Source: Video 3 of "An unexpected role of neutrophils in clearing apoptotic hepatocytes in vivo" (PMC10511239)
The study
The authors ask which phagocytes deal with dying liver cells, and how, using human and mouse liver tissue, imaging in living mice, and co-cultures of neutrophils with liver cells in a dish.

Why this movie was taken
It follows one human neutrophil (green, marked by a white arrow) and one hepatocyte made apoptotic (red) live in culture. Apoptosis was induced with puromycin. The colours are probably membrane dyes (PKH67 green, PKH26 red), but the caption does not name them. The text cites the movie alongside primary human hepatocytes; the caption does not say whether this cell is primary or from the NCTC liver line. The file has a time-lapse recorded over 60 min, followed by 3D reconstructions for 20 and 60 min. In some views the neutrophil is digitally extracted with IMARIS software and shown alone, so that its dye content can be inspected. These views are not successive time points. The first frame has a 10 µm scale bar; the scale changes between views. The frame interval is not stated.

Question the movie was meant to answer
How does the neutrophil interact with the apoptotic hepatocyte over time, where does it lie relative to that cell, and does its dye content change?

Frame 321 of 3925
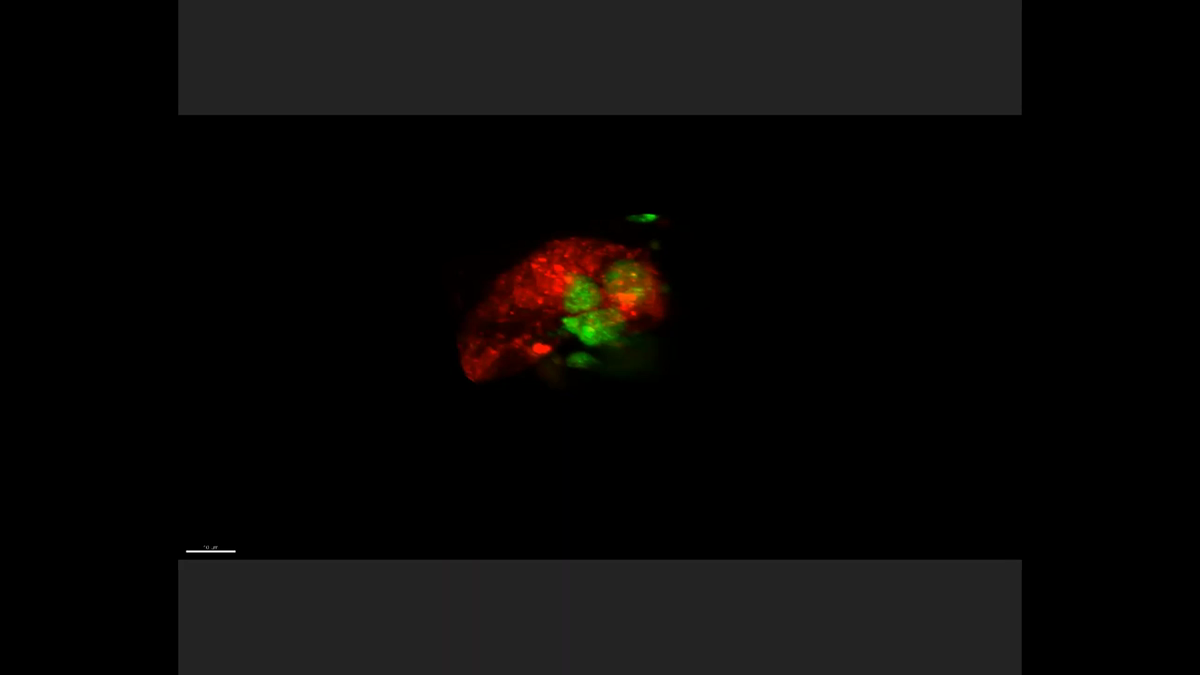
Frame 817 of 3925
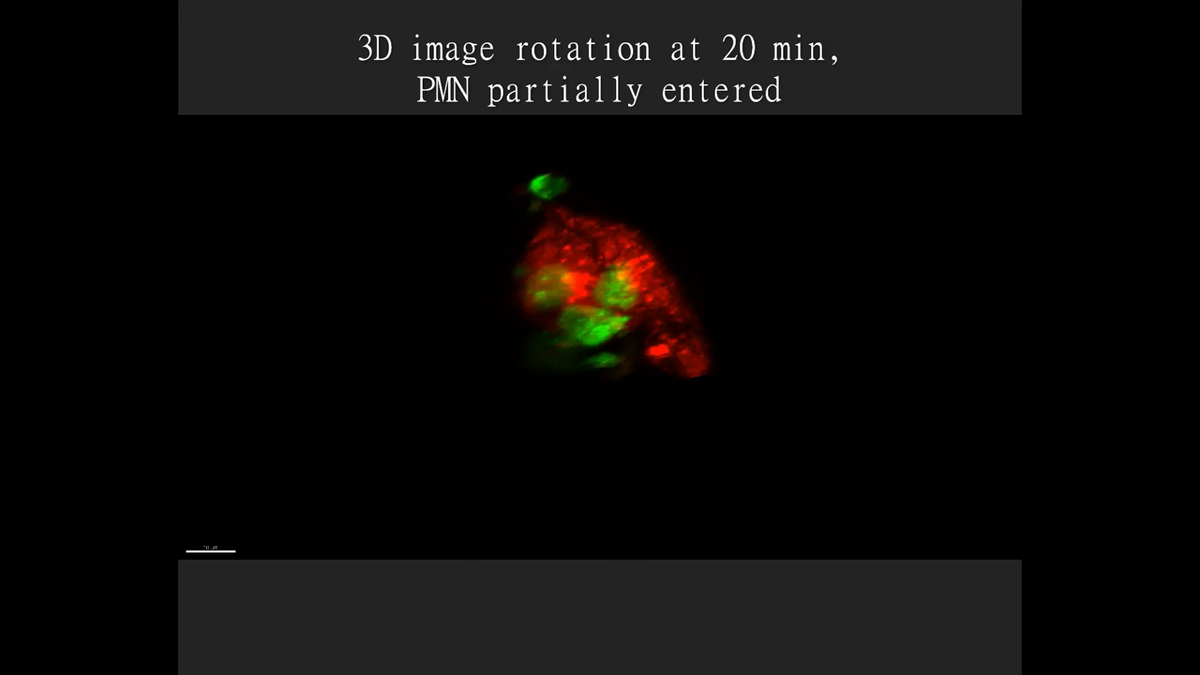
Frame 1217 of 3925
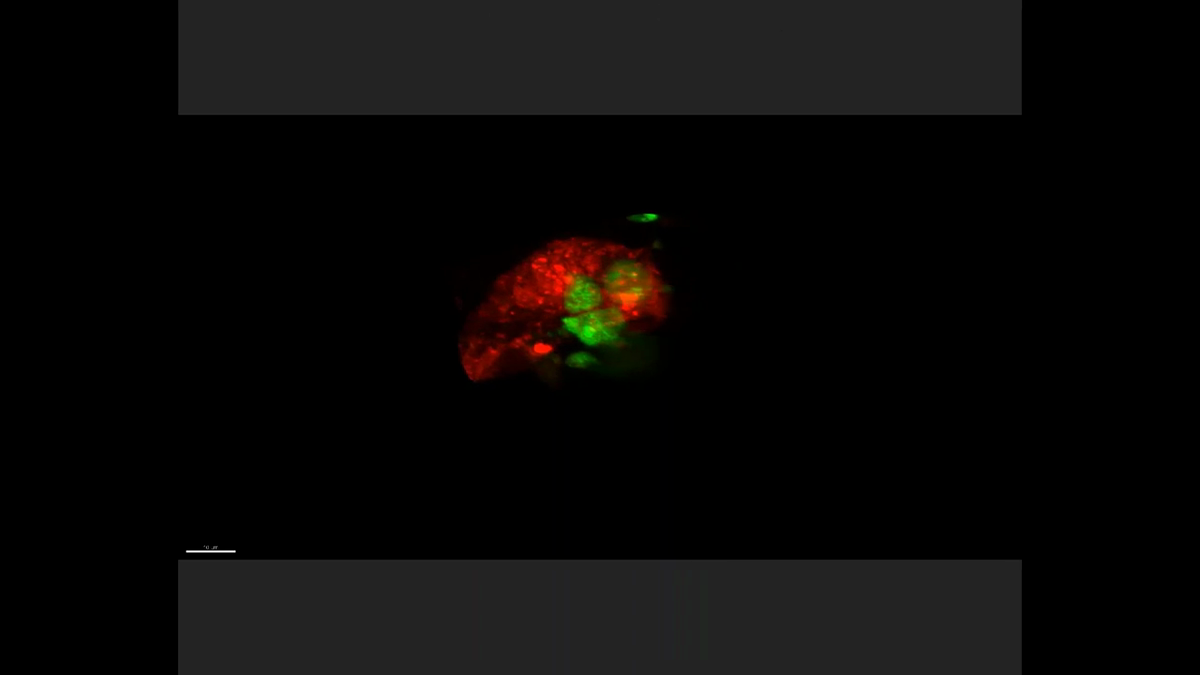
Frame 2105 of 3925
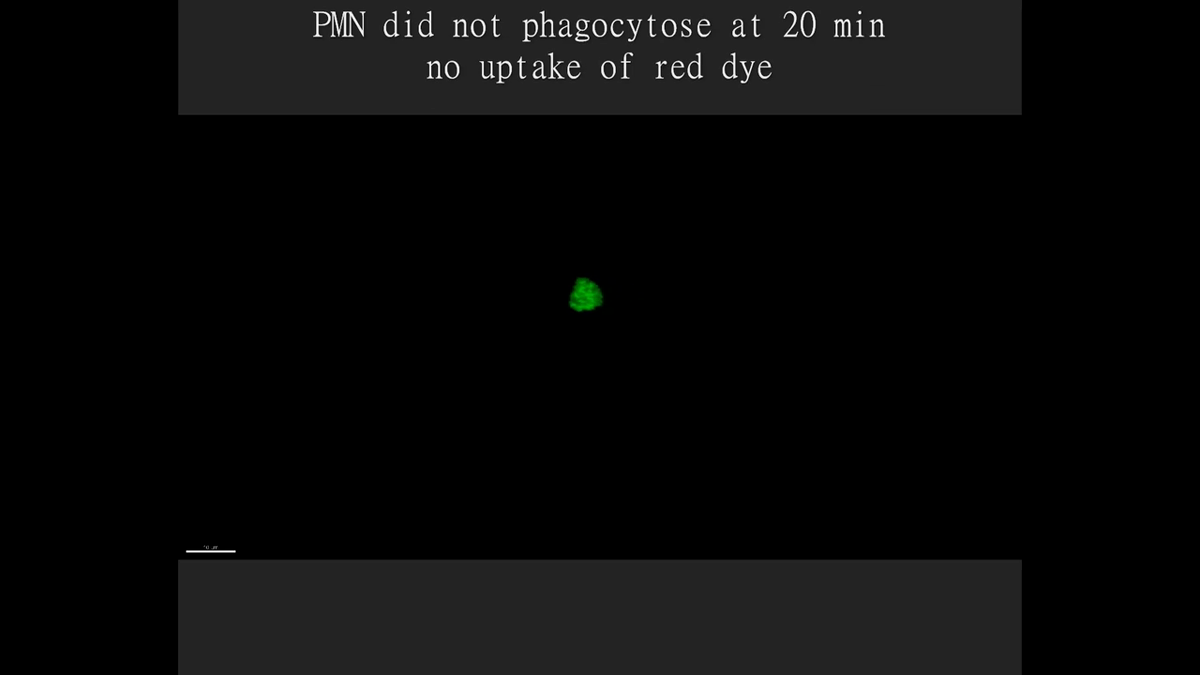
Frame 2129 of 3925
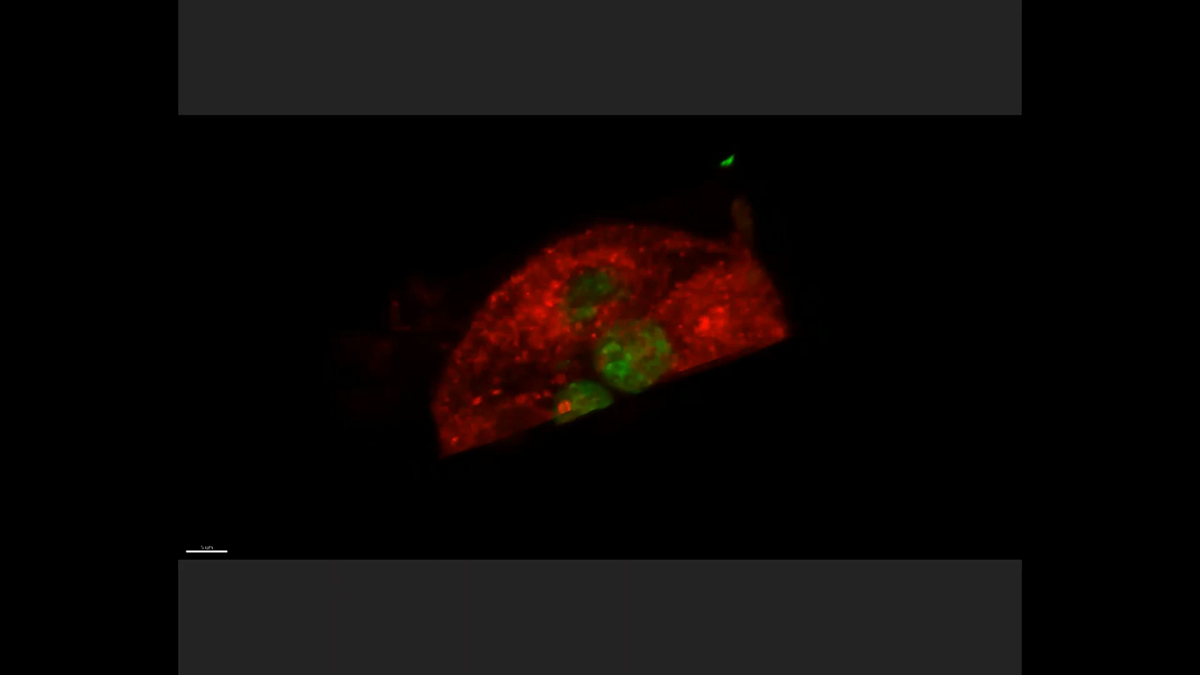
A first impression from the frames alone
The neutrophil may crawl under the hepatocyte or along its flat face rather than into its cytoplasm. The inner neutrophil lies close to the hepatocyte's flat face at both 20 and 60 min, and its visible progress is mostly sideways from the margin. From the flat-face side (2577-2673) little hepatocyte dye covers its dim main part. If the flat face is the one attached to the dish, wedging between hepatocyte and substrate would give the same face-on picture as burrowing, with axial blur supplying a thin apparent cover. That the flat face is the substrate is a guess; it could instead be the limit of the imaged volume. Hepatocyte dye on both sides edge-on argues for burial.

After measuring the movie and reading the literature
Early "burrowing" neutrophil sits in a dye-free cleft
In the one neutrophil filmed, the 20-minute 3D view shows it in a gap between two dyed liver-cell bodies with almost no displayed liver-cell dye on its flat-face side, while the 60-minute view cannot tell whether it is inside the cell or still beside or under it.

What is missing comes first. This is one neutrophil in one movie, informative in one of two reconstructions. The tests that would settle burial (extracellular dextran, substrate reflection, EM, original slices) cannot be run here. My first simulation could not separate a 1 um cover from none. A second, modelling a cleft, shows that true burial or a bright 1 um floor would be seen, but a 0.5 um or dim sheet would not.

A neutrophil inside a hepatocyte should have hepatocyte material all round it. One wedged between cells should be open on a side. Face-on both look alike, so I recovered depth from the rotations, with camera residuals near 1 px. For a maximum-projection render, the minimum over angles limits how much displayed dye lies at each point.

At 20 min the neutrophil lies in a gap between two red bodies. On its flat-face side the red bound is 5-8, against 66-128 in the bodies and about 40 on the far side. It is 14-18 with 2 px tolerance but 34-40 with 4 px. Modelled burial gives 76 or more. Raw frame 1037 shows it directly: red 19 in the neutrophil, 190 and 203 beside it. The yellow edge-on appearance comes from flanking cell in the line of sight.

At 60 min I cannot tell. The neutrophil has moved roughly 5 um sideways (drift uncorrected) and a red ring surrounds it, which favours entry. Its depth has not measurably changed, but green reprojects poorly at this time, so that is weak. Red over the patch (39) is below that in neutrophils outside (69), so a cover is neither shown nor excluded.

That the flat face is the dish is inferred: both bodies end on it, other cells lie opposite, its edge is blurred, and the NCTC protocol used glass-bottom dishes.

The caption says "partially entered" at 20 min, which a cleft does not contradict. The culture figures are face-on; in Fig. 7C the neutrophil sits at the margin between two cells. Orthogonal tissue views and mouse EM support entry in liver independently; nothing here bears on them. Neutrophils crawling under adherent cells are known (PMC8167051).

Verdict: for 1 of 1 neutrophil, a cleft with little displayed dye on one side at 20 min; "under the hepatocyte" is inferred, and 60 min is undecided.

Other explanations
1. Genuine burial by 60 min, perhaps entered sideways from the cleft (about 50%). For: a red ring surrounds the dim patch, clear of the dark border between the red bodies. Against: red over the patch is no higher than in neutrophils outside. Neither is decisive.
2. A thin or dim hepatocyte sheet covers the neutrophil at 20 min (about 30%). For: a check shows a 0.5 um or dim sheet would be missed; display black level unknown. Against: burial under 1 um or more of full-brightness cytoplasm is excluded by the models.
3. Red on both sides edge-on proves burial (first reader's counter-argument; about 10%). Flanking cell in the line of sight gives the same yellow look: frames 463-477 look buried, frame 1037 is almost free of red.
4. Flat face is the edge of the imaged volume (about 20%). For: planar. Against: edge not abrupt. The gap between the bodies remains either way.
5. Low red from misregistration (about 10%). For: bound rises to 34-40 at 4 px. Against: frame 1037 shows it raw.
6. The 60 min patch is partly a dye-excluding hepatocyte nucleus (about 15%). For: nuclei are dark in Fig. 3E and 7C. Against: bright green is seen moving into the place.

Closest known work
Nearest opened: PMC8167051. Human neutrophils crawl and deform between cultured endothelium and glass, by TIRF. Same: neutrophil under an adherent cell. Differs: living endothelium after diapedesis, no claim of entry into a dying cell. Left as new: only that one filmed neutrophil described as partially entering an apoptotic hepatocyte is, at 20 min, in a cleft with almost no displayed dye on one side.
PMC10511239 (source, opened): same movie; the cleft is not described.
PMC10787834 (opened): review citing the source; geometry not questioned in the passages read.
PMC7247839 (abstract only): cell-in-cell structures in liver.
PMC6494422 (abstract only): neutrophils inside megakaryocytes, staged entry.
5 searches found no re-analysis of this movie.

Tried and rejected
Edge-on profiles as a burial test: flanking red contaminates them. First simulation: no cover and 1 um cover indistinguishable. Second simulation: separates burial and a bright 1 um floor, not a 0.5 um or dim floor, and no model gave values as low as observed. Dimming of the inner cell (green p90 about 130-150 to about 80) as evidence of depth: bleaching or thinning fit equally. Comparing extracted neutrophils at 20 and 60 min: display levels differ between views. Face angle and position shift with the fit. Other movies: no usable depth.

